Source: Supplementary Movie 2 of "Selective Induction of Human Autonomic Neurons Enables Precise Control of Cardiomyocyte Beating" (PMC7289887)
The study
The authors treat human pluripotent stem cells with a stepwise series of small molecules and BMP4 (their "aNC" method), aiming to make autonomic neurons, and test the identity and function of the cells obtained.

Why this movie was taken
It is a pharmacological test of the aNC-induced cultures, about day 49 of induction (probably from iPSC line 201B7; the line is not stated for this movie). Cells are loaded with the calcium indicator fluo-4 AM and shown as one pseudocoloured widefield fluorescence view; colour codes fluorescence intensity (no colour bar in the frames seen; apparently blue low, red high). Three drugs are added to the bath during filming: 10 µM capsaicin (TRPV1 agonist) and 100 µM menthol (TRPM8 agonist), both used as sensory neuron agonists, and 40 µM nicotine (nicotinic acetylcholine receptor agonist). On-screen text names the drugs. Images were acquired at 2 per second; the stated observation period is 350 s. No clock or scale bar is visible in the frames seen.

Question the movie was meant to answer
Does fluo-4 calcium signal in these cells change when each drug is added, and in which cells?

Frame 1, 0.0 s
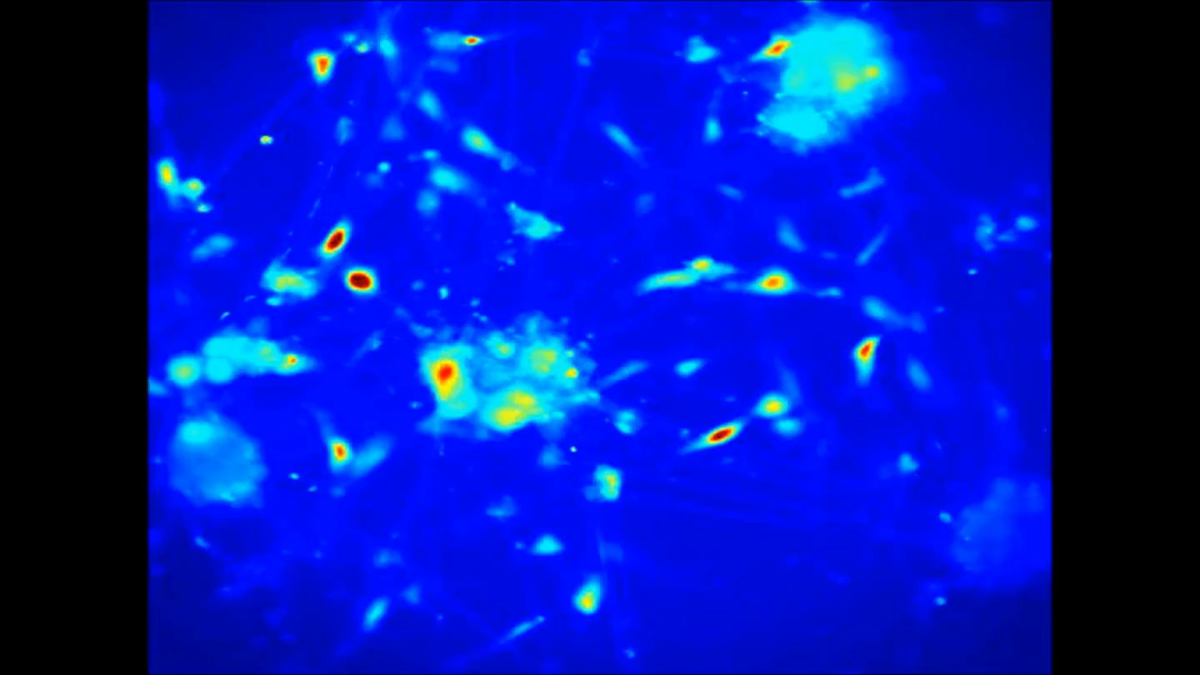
This culture, grown from human pluripotent stem cells for about 49 days, holds scattered cell bodies, many of them spindle-shaped, compact multicellular clumps reminiscent of small ganglia, and faint thin processes that are probably neurites. Neurons, glia and other neural crest derivatives could all be present, and fluo-4 loads them without distinction, so shape alone does not identify the neurons.

A resting neuron keeps cytosolic calcium near 100 nM by pumping it out of the cell and into the ER. Each drug tests for a channel that would break that balance. Capsaicin opens TRPV1 and menthol opens TRPM8, cation channels typical of sensory neurons. Nicotine opens nicotinic receptors, which in autonomic ganglia receive preganglionic acetylcholine; sodium and calcium enter, and the depolarisation recruits voltage-gated calcium channels. A cell with functional receptors should therefore brighten within seconds.

No drug is named on screen yet, so this is presumably the baseline. Most cells give low or moderate signal, while a few single cells and one spot within the central clump are already intense. Those cells may have high resting calcium or be spontaneously active, but heavier dye loading, a thicker cell body or poor health would look the same, because fluo-4 is not ratiometric. Only a change within each cell will count as a response.

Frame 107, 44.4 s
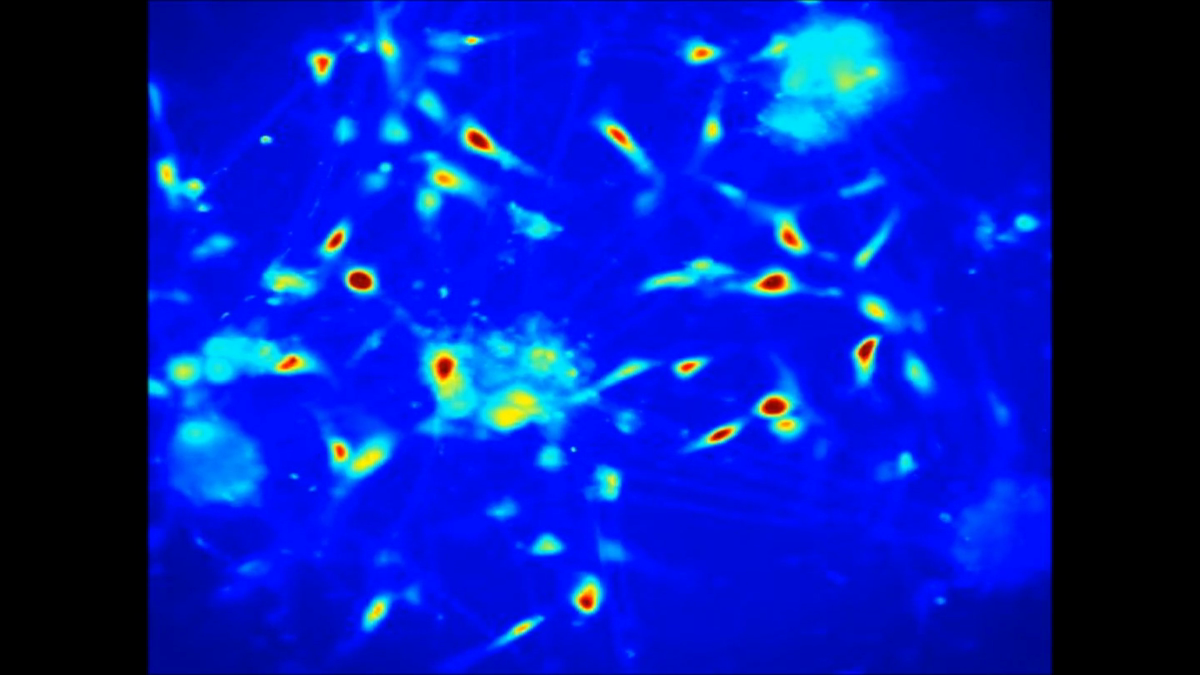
Calcium is climbing in many of the isolated spindle-shaped cells although no drug is named on screen, so this baseline is not quiet. The rises are staggered. A cell at the right edge of the scattered group is high within about 7 s, several in the upper field climb over 20 to 40 s, and two on the right of centre jump only in the last few seconds. The clumps and some neighbouring single cells barely change, and one cell beside the upper clump dims, which argues against brighter illumination or uniform dye drift.

Ramps lasting tens of seconds are slower than single action potentials. They could come from sustained spontaneous firing, or from ER calcium release and store-operated entry, as is common in glia and mesenchymal-like cells. Mechanical or light stress, or a drug added before its label, could do the same. None of this can be credited to TRPV1, TRPM8 or nicotinic receptors yet, and already bright cells have little display range left to reveal a later response.

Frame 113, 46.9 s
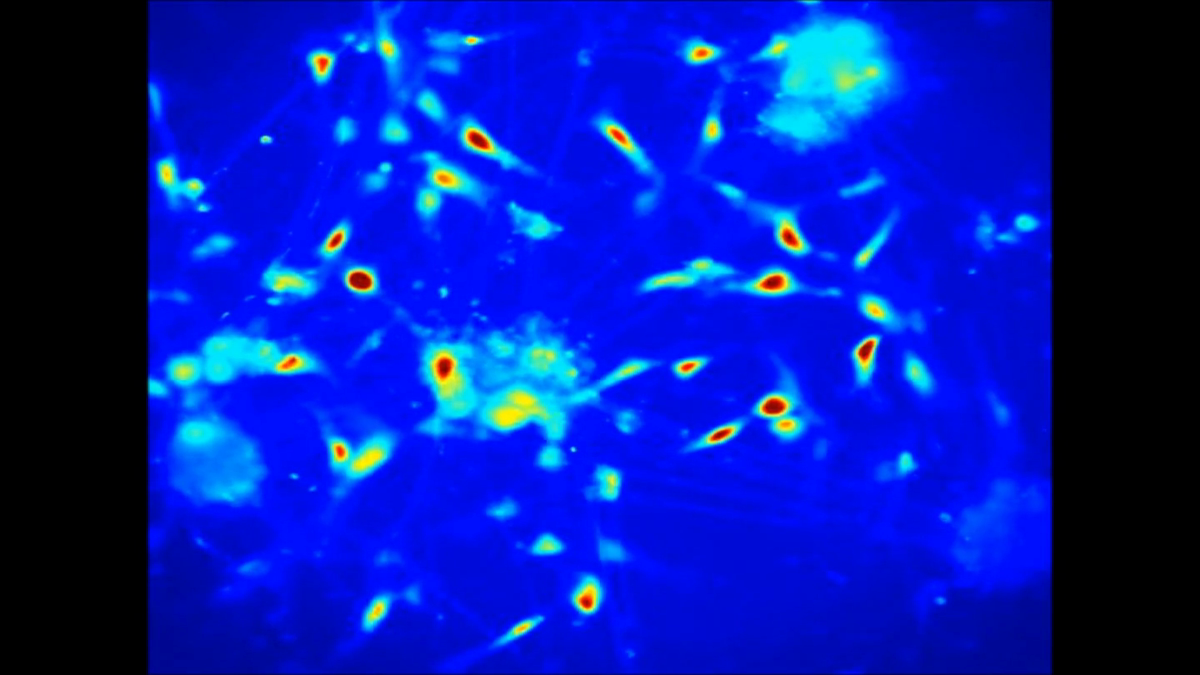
Most bright spindle-shaped cells hold their raised calcium over these 2.5 s, and the large clumps are nearly steady. The calcium rise from a single action potential in a neuron's cell body usually starts to decay within a second or two, so the held signal suggests that entry or store release is continuing and roughly balances pumping. Repeated firing too fast to resolve at two images per second could look the same, and 2.5 s is too short to call this a lasting plateau.

Three places are exceptions. One of the two cells that jumped late, farther right above the horizontal row of cells, is still climbing. A small region at the lower edge of the central clump brightens modestly from about 46 s and stays up. The small cell touching the upper clump, which dimmed at the start of the movie, also begins to brighten at about 46 s. Each acts without visible spread to its neighbours. No drug is named yet, so these rises add to the unsettled baseline and cannot be counted as receptor responses.

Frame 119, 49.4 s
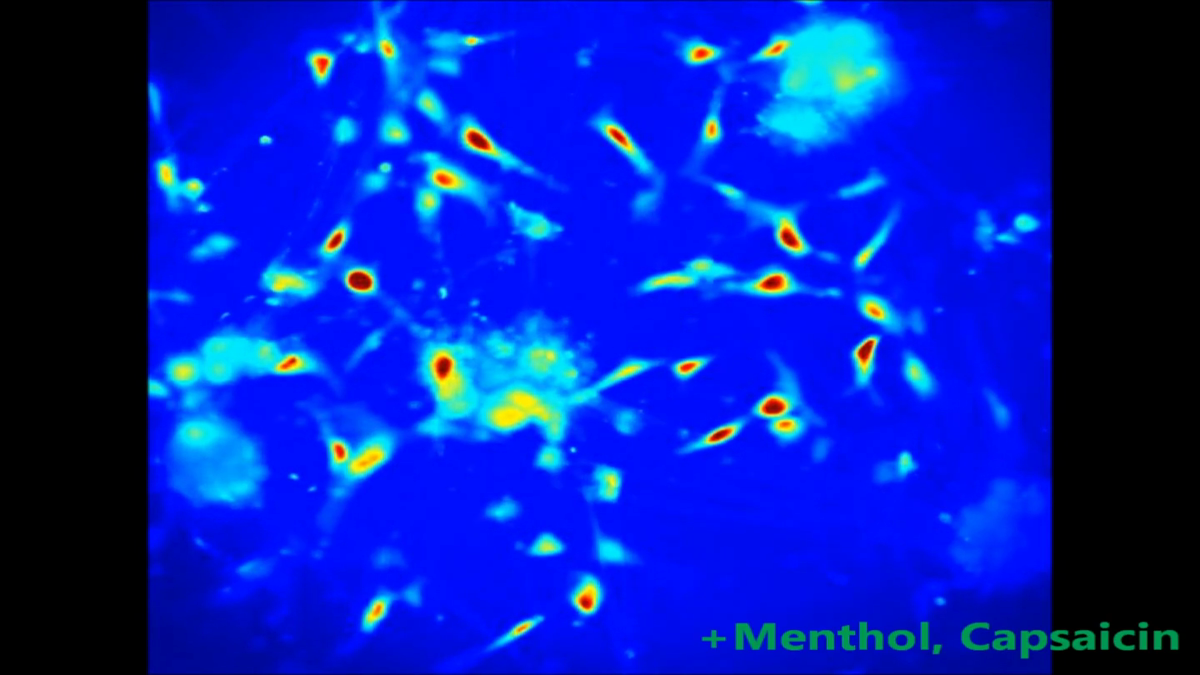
One small cell touching the upper clump raises its calcium strongly just as the label first names menthol and capsaicin, while most other cells and the clumps stay near level. Its rise began about 3 s earlier, near 46 s, and was well under way before the label appeared, so neither drug can be credited unless the label lags the addition. The same cell was already bright at the start of the movie and then dimmed, so a second spontaneous rise is the simpler reading. Dim cells, which have the most room to reveal a response, stay dim. The faint processes fade as the whole background evens out in one step, which is probably video compression rather than falling calcium in neurites.

It is too early to call this a lack of receptors. Both channels open within milliseconds once agonist binds, but the drugs must first mix through the bath. Because the label names the two drugs together, a later rise could not be assigned to one channel. In other work menthol inhibits α7 nicotinic receptors with half-maximal effect near 33 µM [PMC3720735], below the dose used here, so any left in the bath could blunt the nicotine response.

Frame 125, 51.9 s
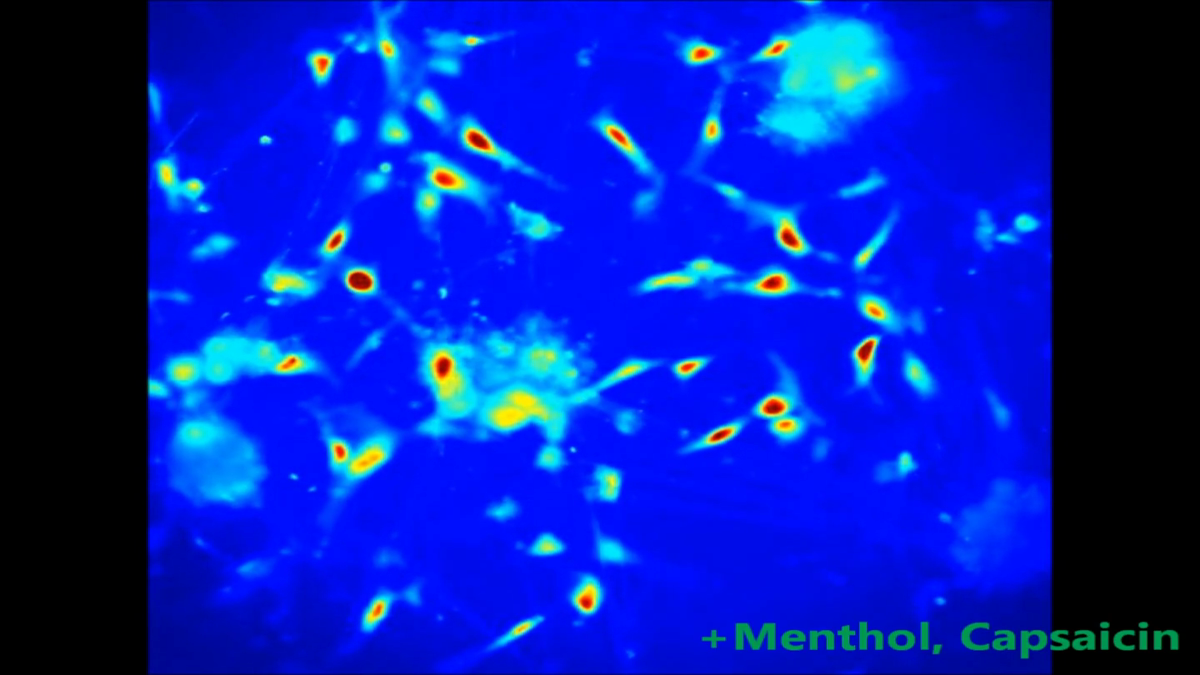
The cells still show no calcium rise that could be credited to TRPV1 or TRPM8, about 2.5 s after menthol and capsaicin were named. The dim cells and the large clumps, which have the most display range left, stay level. Most bright spindle-shaped cells keep their plateaus, so entry or store release still roughly balances pumping. A few, including the paired cells right of the central clump, may be easing very slightly, which would fit pumps starting to outpace entry, but the change is too small to separate from video compression.

Some faint processes at the upper left are visible again, which supports the earlier view that their fading was not a calcium change in neurites.

If both drugs had already reached the cells, this silence would count against abundant functional channels, at least in the dim cells. Slow mixing in the bath remains possible, so the next tens of seconds are the better test.

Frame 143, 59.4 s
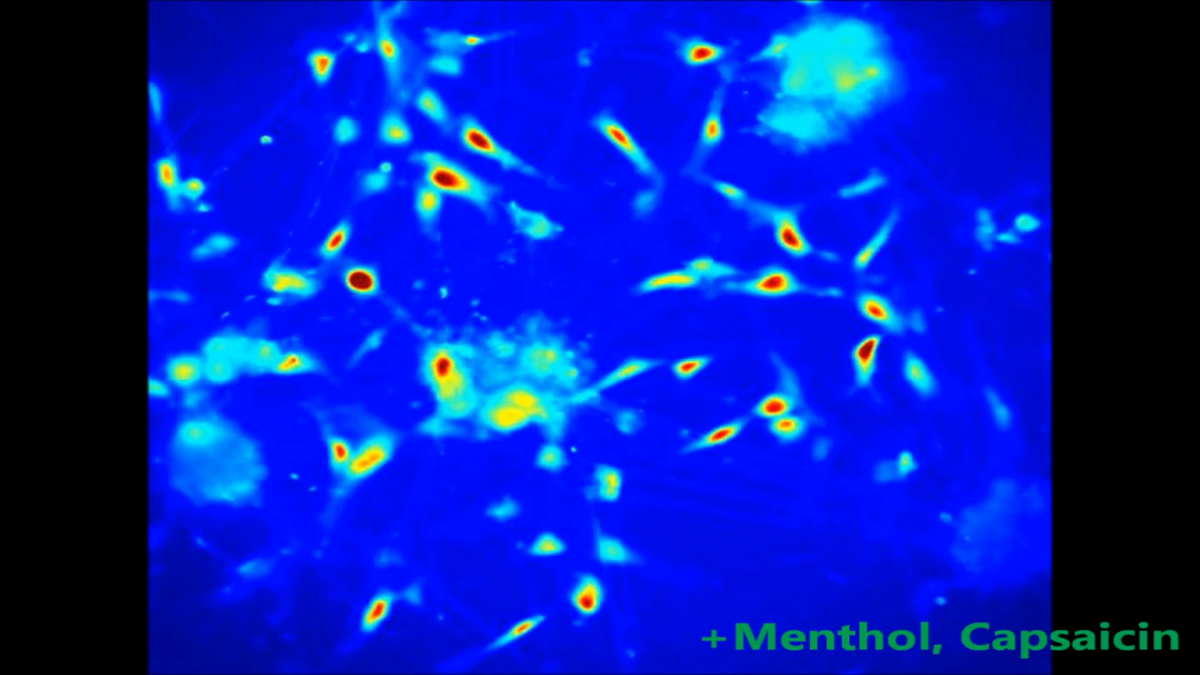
About 10 s after menthol and capsaicin were named, single cells are still moving in both directions, with about as many rising as falling, so there is no shared response to suggest widespread functional TRPV1 or TRPM8. The clearest change is in the small cell touching the upper clump, which had risen around the time of the label, peaks near 51 s and drops to about the clump's level by 60 s while its neighbours hold. Its entry or release probably stopped and pumps cleared the calcium, though dye lost through a damaged membrane would look similar; a later rise would favour clearance.

The upper of the paired cells right of the central clump and the spindle cell beside it ease more slowly, supporting the slight decline suspected earlier. In other work menthol also inhibits voltage-gated channels, but fading of spontaneous activity is enough to explain this.

Two neighbouring spindle cells in the upper left rise, one early and one several seconds later, and a few cells elsewhere climb gradually, mostly continuing rises that began before the label. These staggered rises are no more frequent than in the baseline and cannot be assigned to either drug. The large clumps stay level.

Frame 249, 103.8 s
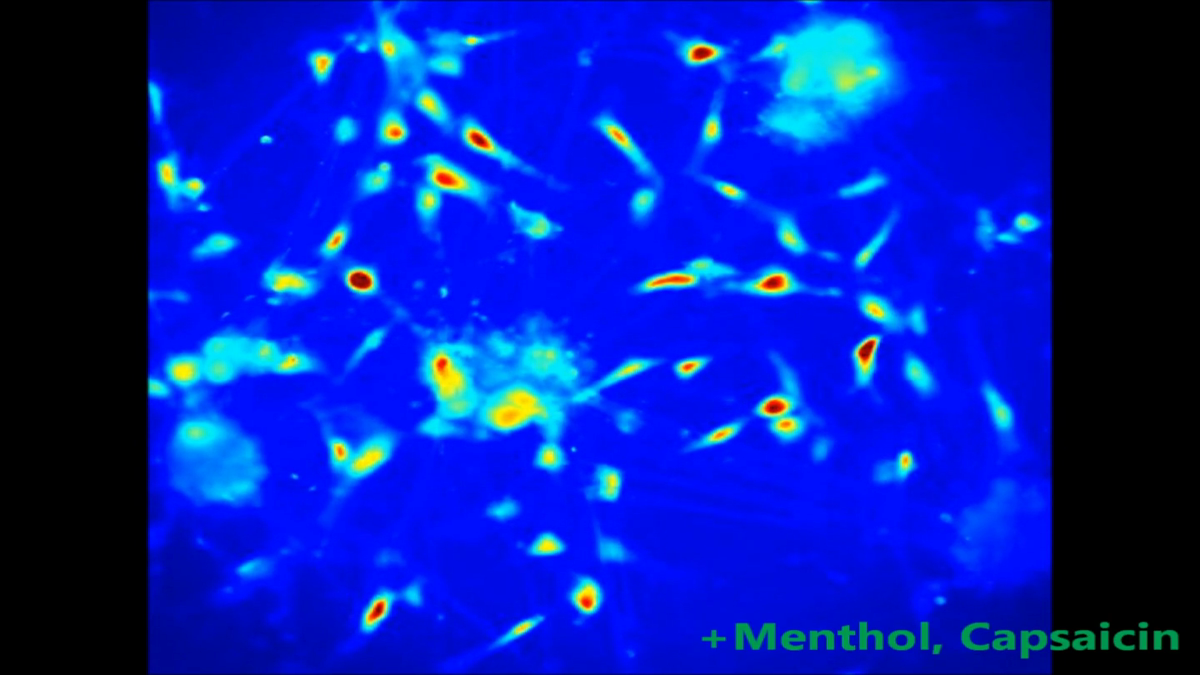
Individual cells are cycling through slow calcium rises and falls, each on its own schedule, more than 50 s after menthol and capsaicin were named. The spindle cell below and left of the upper clump peaks near 76 s and then declines. Among the scattered cells farther right, one peaks near 83 s and falls by 104 s, while its neighbour drops steadily from about 67 s. Others climb gradually, including a dim elongated cell near the right edge. The large clumps stay level.

The small cell touching the upper clump, which had dropped, flares again near 87 s and falls back by 100 s. It therefore kept its dye, and the earlier drop was clearance. Such repeated, staggered transients probably reflect store release and refilling, or bursts of firing, with pumps clearing calcium between episodes. The upper paired cell also rises again, so its decline needs no lasting menthol block.

In the paper's companion culture made by the cNC method and given the same drugs, a cluster of cells brightens about 10 to 20 s after the label. Nothing like that step happens here, which argues against widespread functional TRPV1 or TRPM8, although a few responders could still hide among the spontaneous rises.

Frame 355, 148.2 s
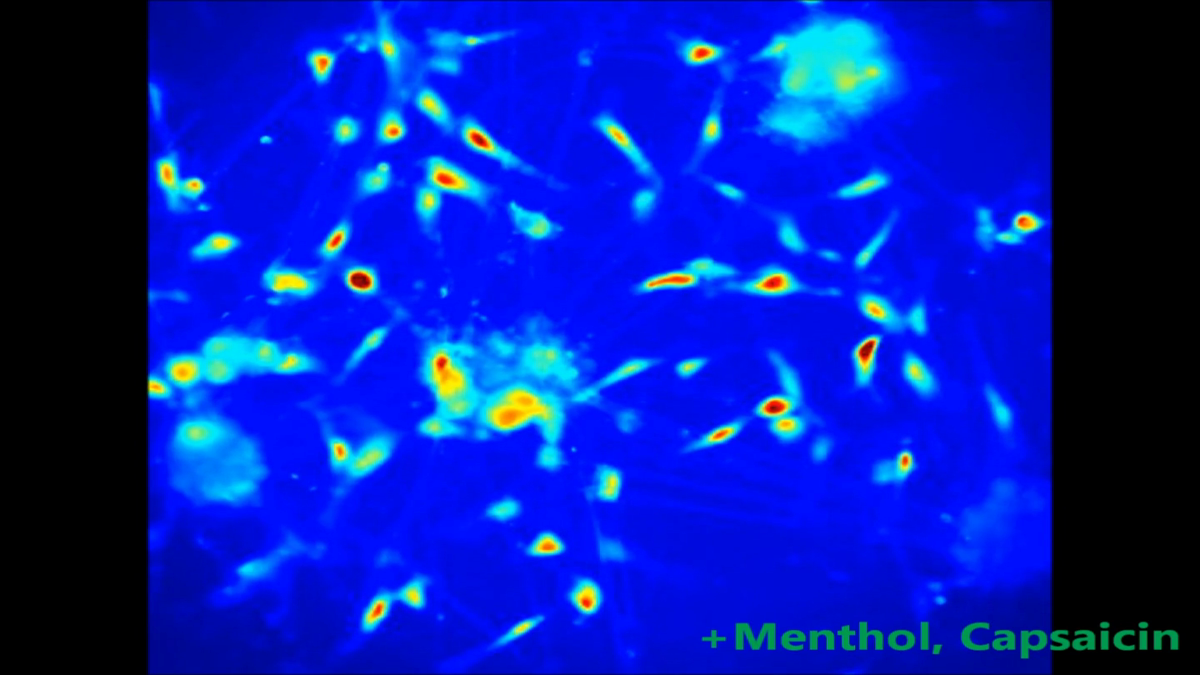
Single cells keep cycling their calcium independently, nearly 100 s after menthol and capsaicin were named. The long spindle cell right of centre and one in the upper left rise together near 118 s. Both fall back within about 15 s, but most neighbours do not join them. Other cells move in opposite directions: the small round cell at the right edge climbs from about 126 s, while the elongated cell below it, which had been climbing, declines. The small cell right of the central clump fades steadily, and the cell under the clump also dims.

This mixture fits cell-autonomous store release or bursts of firing better than a shared drug signal or a spreading wave. TRPV1 usually desensitises during sustained capsaicin exposure, so new rises this late are unlikely to mark first channel opening, though they do not exclude modulation.

The large clumps stay mostly level, apart from modest brightening in the central clump's lower bright region. Nicotine must therefore produce a clustered onset to stand out from this background.

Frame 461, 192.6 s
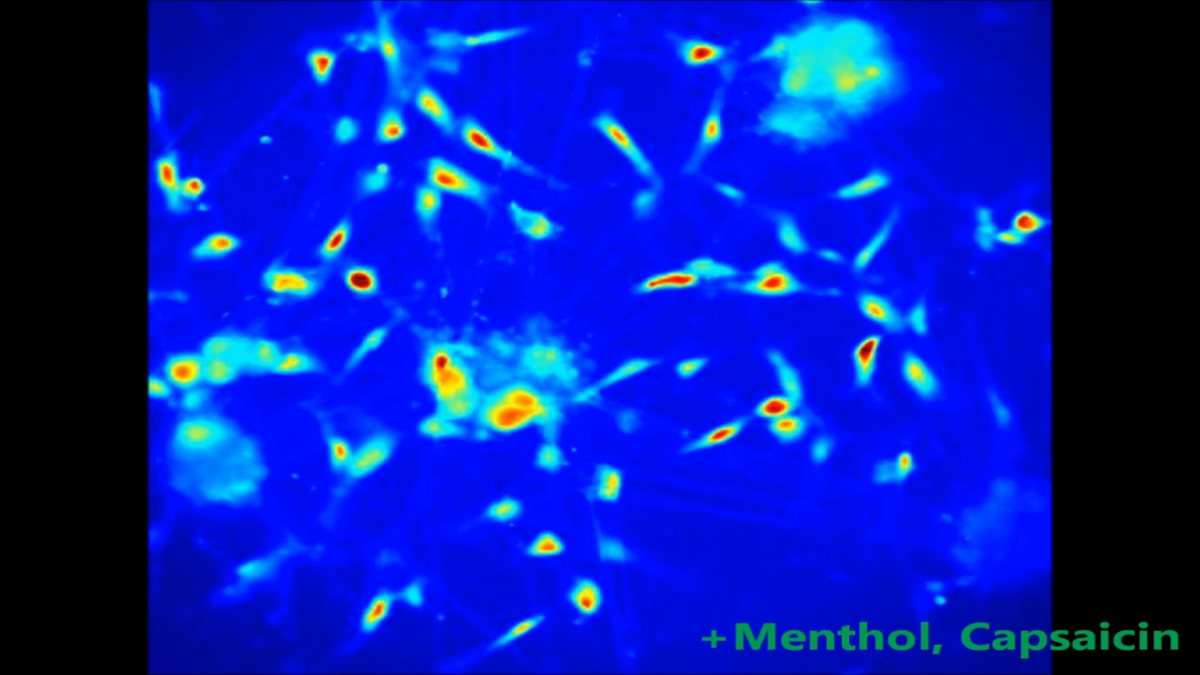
Calcium activity stays asynchronous and partly repetitive more than 140 s after menthol and capsaicin were named, but it is becoming sparse. Only a few cells start a clear rise in each 10 s, far fewer than in the first 50 s, and this decline has been gradual. The round cell at the right edge, which had been climbing, dips by about 160 s, rises to a sharper peak near 186 s and is falling again by 192.6 s. Because one cell repeats the rise, cycles of store release and refilling, or recurrent bursts of firing, are more likely than a single delayed drug response. That cell is also still able to clear calcium, which argues against irreversible overload.

The small cell farther down on the right peaks at about 153 to 163 s, then declines. The dim cell attached to it brightens modestly over the same seconds and falls back with it, so this pair may be coupled or share a stimulus, although no wave goes farther. One cell in the upper left and one near the bottom dim, while a few others brighten modestly. The large clumps stay level.

Nicotine has not been named, so this is the background just before its test: scattered single-cell events, with several dim cells that could still reveal a clear rise.

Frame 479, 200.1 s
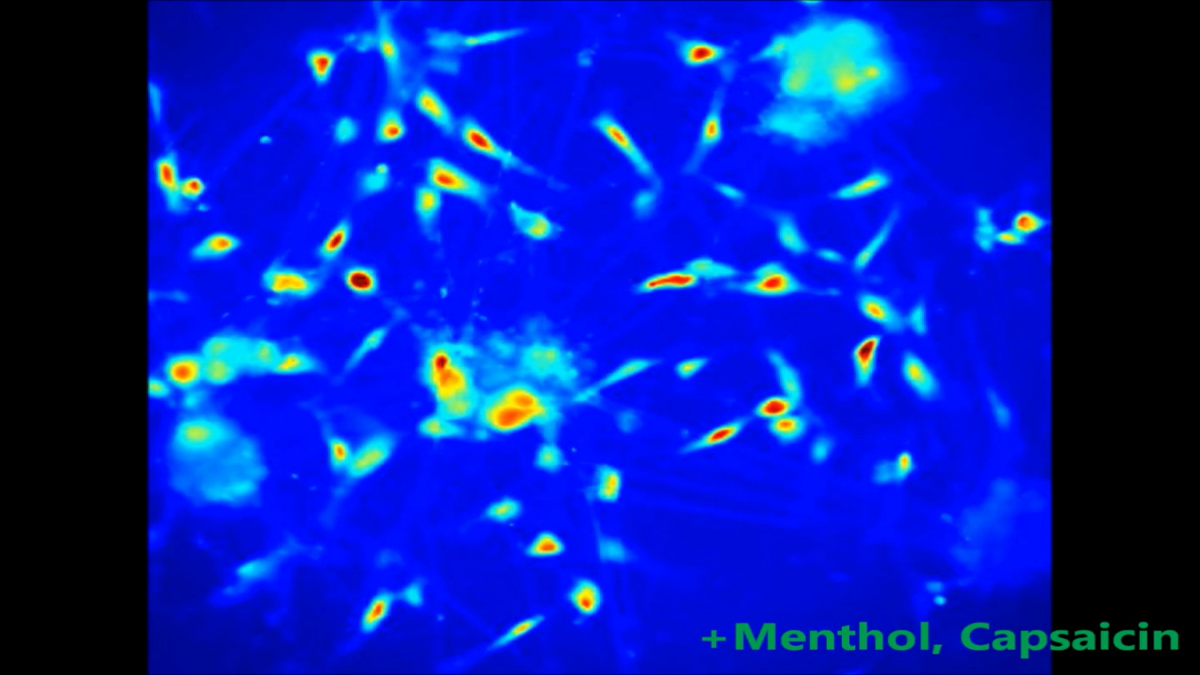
Calcium is nearly steady across the culture over these 7.5 s, with menthol and capsaicin still the only drugs named. The clearest change is in the round cell at the right edge, which keeps declining gradually from its peak near 185 s. Its pumps are probably still clearing calcium after the second rise, and a fall lasting more than 10 s fits the slow store-release or burst cycles seen earlier better than recovery from one action potential.

The other bright spindle-shaped cells mostly hold their levels, so they are either between slow swings or balancing continued entry or release against pumping. The dim cells and large clumps do not rise either. This quiet stretch adds no evidence for TRPV1 or TRPM8, and it gives a useful reference: without a new stimulus, few cells change within several seconds, so many cells rising together after nicotine would stand out.

